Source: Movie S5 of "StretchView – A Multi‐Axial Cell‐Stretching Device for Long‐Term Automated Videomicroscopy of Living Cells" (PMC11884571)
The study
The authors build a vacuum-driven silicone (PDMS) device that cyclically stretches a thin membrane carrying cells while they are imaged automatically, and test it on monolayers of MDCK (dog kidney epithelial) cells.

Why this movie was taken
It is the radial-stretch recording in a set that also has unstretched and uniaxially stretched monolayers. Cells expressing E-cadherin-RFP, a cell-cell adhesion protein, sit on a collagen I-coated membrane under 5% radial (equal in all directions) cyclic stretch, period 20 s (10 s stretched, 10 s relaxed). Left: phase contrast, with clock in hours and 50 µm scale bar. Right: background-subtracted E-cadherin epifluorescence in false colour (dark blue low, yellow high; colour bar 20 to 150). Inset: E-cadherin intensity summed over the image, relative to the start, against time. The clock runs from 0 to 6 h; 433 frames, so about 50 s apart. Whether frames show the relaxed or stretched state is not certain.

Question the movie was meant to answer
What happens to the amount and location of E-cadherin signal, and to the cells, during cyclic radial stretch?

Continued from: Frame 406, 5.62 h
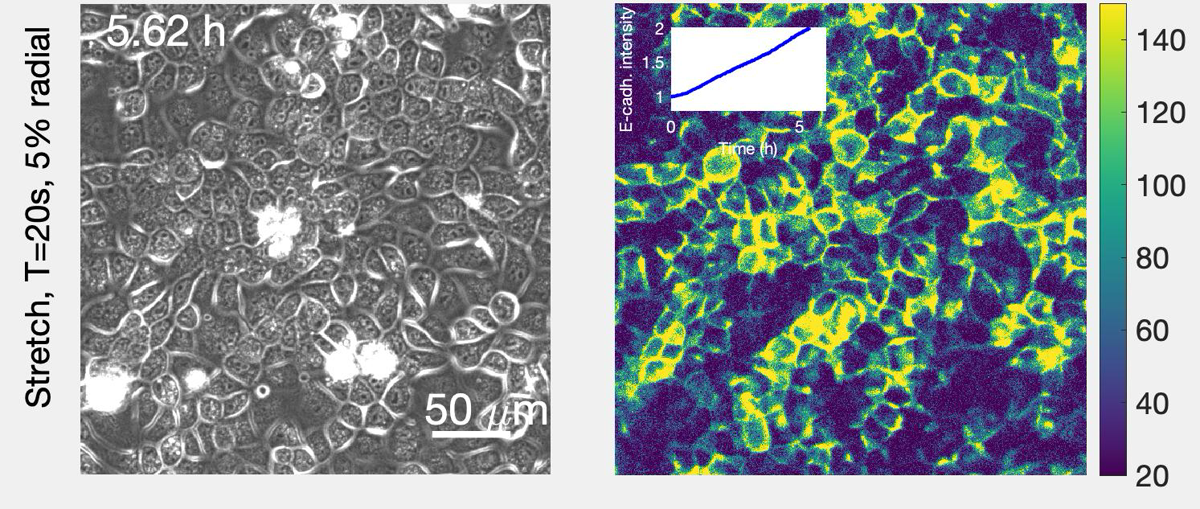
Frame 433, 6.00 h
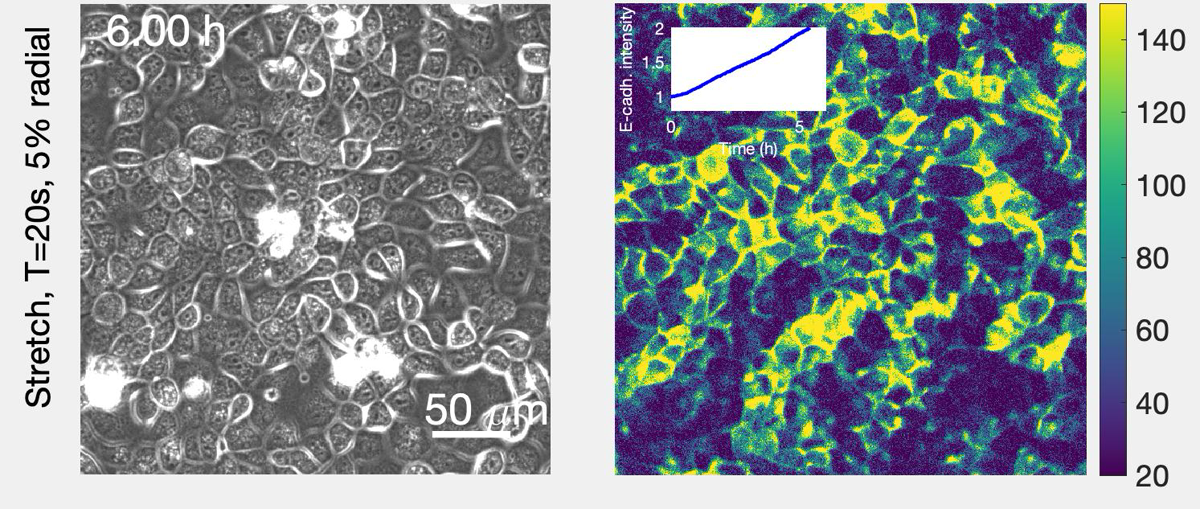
The stretched sheet ends still strongly adherent at about 1,080 cycles, still losing and gaining cells. Just right of the dead central cell, the rounded cell turns into a refractile ring by about 5.65 h, its E-cadherin-RFP packed into a compact disc. It holds this form until about 5.96 h, then breaks into a granular clump by 6.00 h as the signal smears out. It had first rounded up like a mitotic cell, so it may have died during an attempted division. The oval ringed cell at the chain's lower end instead divides: its ring widens at about 5.76 h and becomes two-lobed by 5.85 h. Its outline fades because it has split and its daughters spread, not because adhesion was lost. The two ringed cells above the dead central cell stay undivided, so their mitosis remains unproven.

To the lower right of the knot, low-E-cadherin cells lie around a smooth, steep-edged patch that is already outlined as the interval starts and widens until about 5.8 h. Faint specks inside it suggest a very thin cell rather than bare membrane. Scattered contacts beside the knot meanwhile join into a thick E-cadherin band.

Overall, E-cadherin about doubles and concentrates at remodelling contacts. The cells still brighten slightly to the end; any late slowing is uncertain because the brightest contacts saturate the display. An unstretched companion sheet shows no such rise, which supports stretch as the cause.

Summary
MDCK cells hold one another through E-cadherin, whose tail connects via catenins to contractile actomyosin, so junctions carry the load of each stretch and can, from other work, reinforce under tension. At 0 h, E-cadherin-RFP outlines only scattered groups in a nearly continuous sheet. Summed signal rises slowly for about 45 min, then almost linearly: about 1.2-fold by 1.5 h, 1.5 by 2.9 h, 1.7 by 4.1 h and 2 by 5.36 h, where the curve leaves its axis; the climb steepens modestly, from about 0.18 to 0.23 per hour, after about 3.8 h. Many dim cells gain outlines, while strong expressers draw into domed clusters from about 2.4 h, probably by contraction. Low-signal regions sometimes thin into smooth patches: one widens from about 1.9 to 2.5 h, then shrinks and reopens before neighbours narrow it at about 4 h; another is sharply outlined by about 5.6 h and remains at the end. Cells turn over throughout. At least seven rounded, mostly E-cadherin-ringed cells divide between about 1.9 and 5.8 h, while one cell condenses by 1 h, another at 1.6 h, and several more from 4.15 h, probably by apoptosis. The sheet thus strengthens many contacts while replacing cells and thinning locally.

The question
E-cadherin-RFP about doubles over some 1,080 cycles and spreads from a few groups (0 h) to contacts across much of the sheet (2.14 and 4.08 h). It concentrates in thick borders and clusters (4.82 and 6.00 h), with some signal over cell bodies, while other cells stay dim. The cells remain largely cohesive but rearrange, divide and die. This movie has no unstretched period, but the study's unstretched sheet keeps its summed signal within about 2% for 6 h, so routine maturation or reporter drift is an unlikely explanation. That control is a single field of larger, flatter cells, so differences between cultures, cell doming or focus could still contribute. RFP need not track native E-cadherin, and the final total is off scale.

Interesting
1. Smooth patches form among low-E-cadherin cells near strongly adherent clusters (from about 2 h and about 5.6 h). Contracting clusters may pull weaker contacts apart. I am moderately sure of the association, not of the cause, nor that these are true gaps; faint specks in the second suggest a thin cell. Test with a membrane dye, traction or laser-ablation measurements, and low-dose blebbistatin.

2. Divisions and deaths run side by side, and two of the late-dying cells had first rounded up. In other epithelia stretch promotes division and crowding triggers extrusion, both through Piezo1 (PMC12571905). Here the divisions are clear and apoptosis is fairly likely; a link to stretch, crowding or failed mitosis is a guess. The compact E-cadherin signal over dying cells disperses as they fragment, perhaps by protease cleavage. Test with caspase-3 and cell-cycle reporters, Piezo1 block, and division and death counts in an unstretched sheet.

3. E-cadherin rises near-linearly after a slow start, without a visible plateau before the curve goes off scale, and a wider radially stretched field from the same study keeps brightening to 12 h. Supply may increase or removal slow down. I am confident of the rise in signal, not of its mechanism. Test with photoconvertible E-cadherin, blocked endocytosis or protein synthesis, and native E-cadherin blots.

